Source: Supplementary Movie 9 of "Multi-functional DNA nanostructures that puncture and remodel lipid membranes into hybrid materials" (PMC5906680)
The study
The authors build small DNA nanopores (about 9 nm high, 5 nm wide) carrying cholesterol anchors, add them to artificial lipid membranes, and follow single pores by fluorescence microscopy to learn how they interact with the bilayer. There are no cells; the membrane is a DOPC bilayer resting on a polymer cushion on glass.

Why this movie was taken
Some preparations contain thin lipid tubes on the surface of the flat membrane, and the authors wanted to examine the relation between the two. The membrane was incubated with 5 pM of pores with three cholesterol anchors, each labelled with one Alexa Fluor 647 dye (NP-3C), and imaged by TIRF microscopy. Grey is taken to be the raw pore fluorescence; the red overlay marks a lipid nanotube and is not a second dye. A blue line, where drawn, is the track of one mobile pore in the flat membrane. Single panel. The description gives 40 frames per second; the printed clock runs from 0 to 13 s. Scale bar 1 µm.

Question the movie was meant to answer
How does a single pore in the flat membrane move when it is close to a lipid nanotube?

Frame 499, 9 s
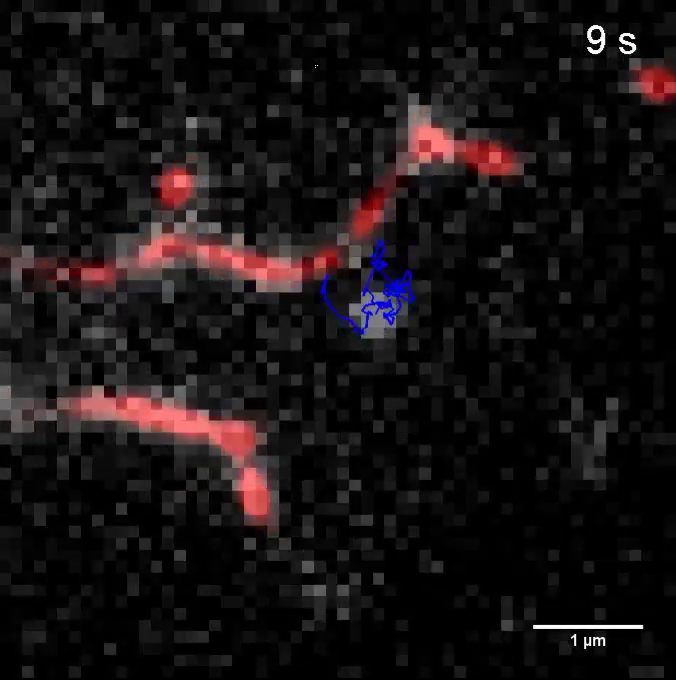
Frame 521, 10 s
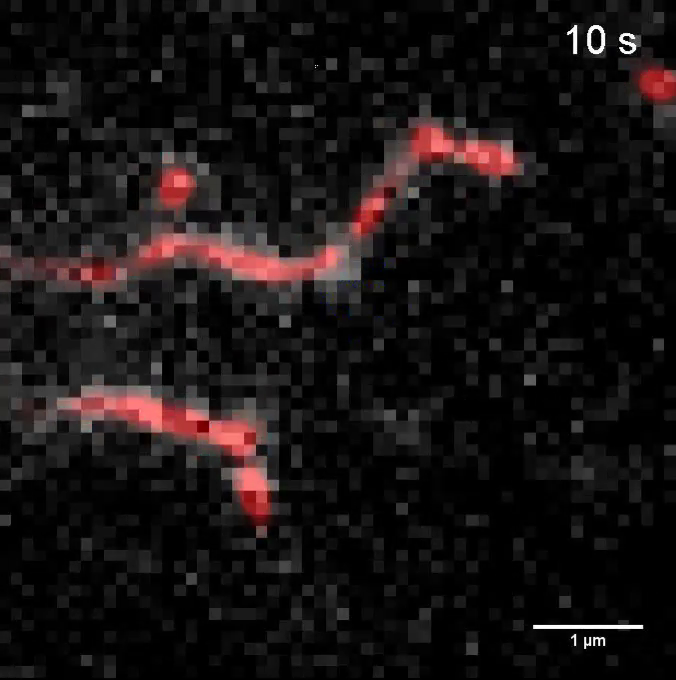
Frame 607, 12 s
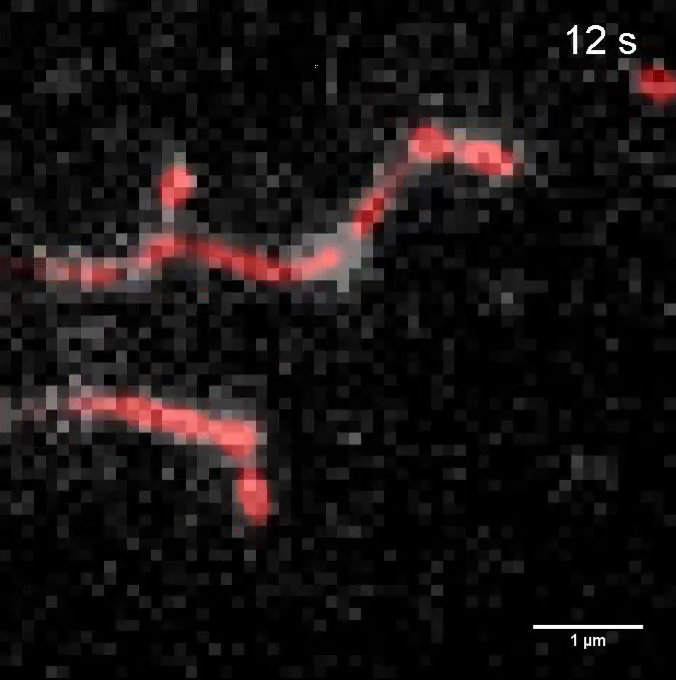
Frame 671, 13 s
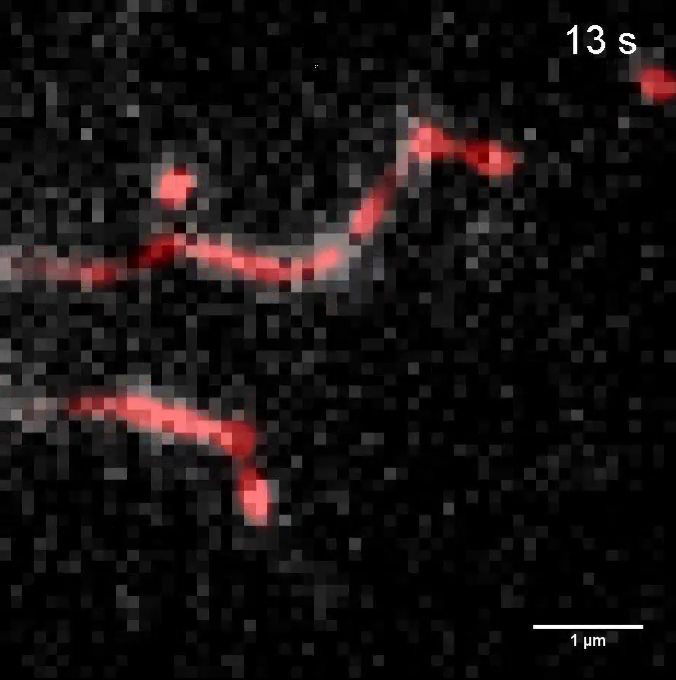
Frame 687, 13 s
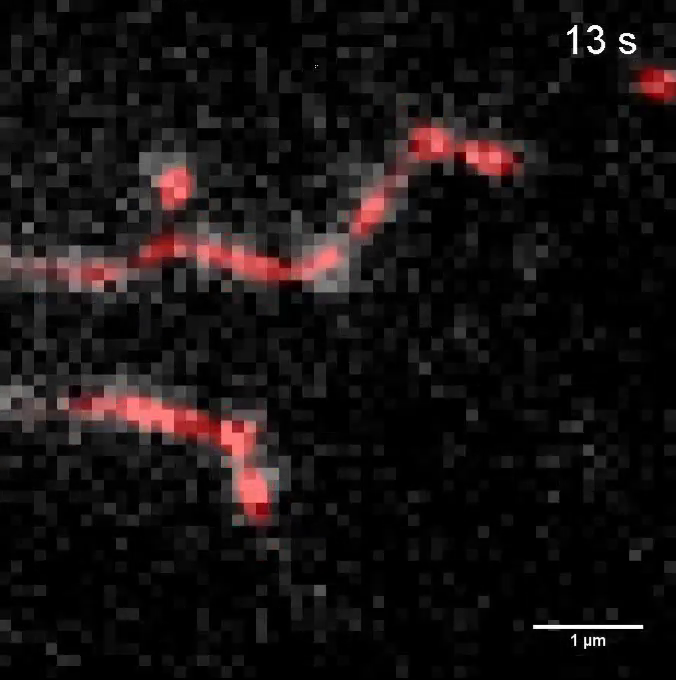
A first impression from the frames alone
The pore ends as a retained spot on the tube's line after several same-side returns. Seen: the mobile dye patch moves to the bend at about 10.4 s, the bend brightens as the patch leaves the flat membrane, and a compact patch stays centred on the tube for over three seconds. All earlier close visits ended on the original side. Inference: the tube is not only a reflecting barrier, because a barrier alone would let the pore leave. The pore may be wedged under the tube, bound at its contact with the sheet, or held in a short stretch of tube membrane. No track is drawn here, so identity rests on continuity of the dye.

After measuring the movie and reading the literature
A wandering DNA pore gets caught on tube
One DNA pore drifting in a flat membrane approached a thin lipid tube six times, turned back five times, and on the sixth moved onto the tube's line, where a bright spot then stayed for the last 3.3 seconds of the movie.

The movie asks how one pore in a flat membrane behaves beside a lipid nanotube. The paper's answer is that pores bounce off. For the one pore followed here that fits five of six close visits. The sixth ends differently.

For ten seconds the pore wandered on one side of the upper tube, never nearer than 0.16 um to its centre line and never across it. Five visits within 0.4 um ended with the pore moving away on the same side. From frame 507 to 527 it moved steadily from 0.63 um onto the line, at unchanged brightness. The authors' track stops at frame 519, as the patch merges with the tube signal. From there a spot stays on the line until the movie ends, 3.3 s by the clock.

The tube is full of other pores, so I added artificial dots to earlier frames at the same bend. The held spot's sideways scatter, 0.025-0.029 um, is what a fixed dot gives. Dots moving in two dimensions were recovered as such, so sideways motion would have been seen. A purely reflecting line does not predict a spot centred on the line for this long. Capture of this pore on the tube, or at its junction with the sheet, is the best reading; coincidental immobilisation just beneath the tube is less likely but not excluded.

The spot also shifts along the tube, by about 0.10 um, two to three times more than a fixed dot. I first took this as the pore sliding along the tube. A further test speaks against relying on it. The held spot's brightness, 2615, lies between one dye (1735) and two (3300), and a fixed dye with a second dye moving along the tube gives the same shift. Brightness was one dye's worth on arrival and nearly so at the end, so a tube pore may have shared the place for a while. The display is clipped, so this too is uncertain.

Joining the tube's normal traffic is not supported: those pores diffuse at about 1 um2/s, which would spread far wider. The pore was slow even when free, about 0.06 um2/s, against 1.2 and 2.8 for mobile pores in the paper. The paper links slowness to clusters, so it may not be a single pore.

The paper already reports immobile pores at tube kinks, and confinement of lipids at curvature is published. What remains is one arrival followed by a hold, in one movie. Its mechanism is untested, and no other movie could be scored. Raw, unclipped data with many contacts would settle it.

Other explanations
1. Chance dwelling beside a purely reflecting line (about 0.03). With D 0.06, staying within 0.25 um for 3.25 s has P=0.004. For: P rises to 0.15 if D had fallen to 0.02, and this was the one of 6 visits picked after the fact. Against: that 0.25 um band is far looser than the 0.03 um seen, and a reflecting wall predicts an offset to the original side.
2. The pore bleached or left and another pore lit the bend (about 0.1). For: brightness later exceeds one dye. Against: continuous path at one-dye brightness on arrival. A swap inside one spot width cannot be excluded.
3. Captured pore plus a second, tube-borne pore at the same place for part of the hold (about 0.5; compatible with capture). For: median brightness 2615 against 1735 for one and 3300 for two; a second moving dye reproduces the along-tube scatter. Against: clipped display makes brightness uncertain.
4. Captured single dye that moves along a short stretch of tube (about 0.2). For: a dye with D 0.05 um2/s in 0.4 um gives scatter 0.12 along and 0.03 across. Against: it predicts brightness near 1700, not 2615.
5. Immobilised in the flat sheet by the cushion, by coincidence below the tube (about 0.12). The paper reports immobile spanning pores. With a second emitter allowed, the along-tube scatter no longer argues against this; only centring on the line does.
6. Subtraction or clipping artefact (under 0.03): synthetic dots confined in two dimensions were recovered with sideways scatter of 0.11 um.

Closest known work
Nearest outside paper, passages read: PMC5371976. Single lipids on a supported bilayer draped over nanoparticles are mobile on flat areas, avoid moving onto curved ones, are confined once there, and flat-to-curved transitions are hard to find. Same: avoidance plus confinement at curvature. Differs: lipids and nanoparticle bumps, not DNA pores and lipid tubes.
PMC5906680 (source, opened): bouncing, and separately immobile pores at kinks and branches, already reported. What is left as new is only one directly seen arrival that was followed by a hold.
PMC5824810 (passages read): cholesterol-anchored DNA origami makes tubules on vesicles; no single-particle capture in those passages.
PMC4634128 and PMC9750143 (abstracts only): proteins sorting or enriching on membrane nanotubes.
PMC5364398 (abstract only): simulations of a membrane-spanning DNA pore.

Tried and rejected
My first reading, that the held pore itself moved along the tube, was dropped after a two-emitter simulation reproduced the same scatter. The first surrogate test was discarded because its background frames still contained the real pore near the bend; redone with the pore at least 6.5 pixels away and a clip-aware fit. The plain Gaussian area, which suggested a broader held spot, was dropped because clipping flattens the spot. A test for blocked traffic in the tube was inconclusive: the arm beyond the bend goes from 44.8 to 41-42 and the left tube from 56 to 52, while the separate lower tube fades steadily. Contact scoring in Movies 7 and 11 failed; in Movie 11 the drawn white box was detected as spots.

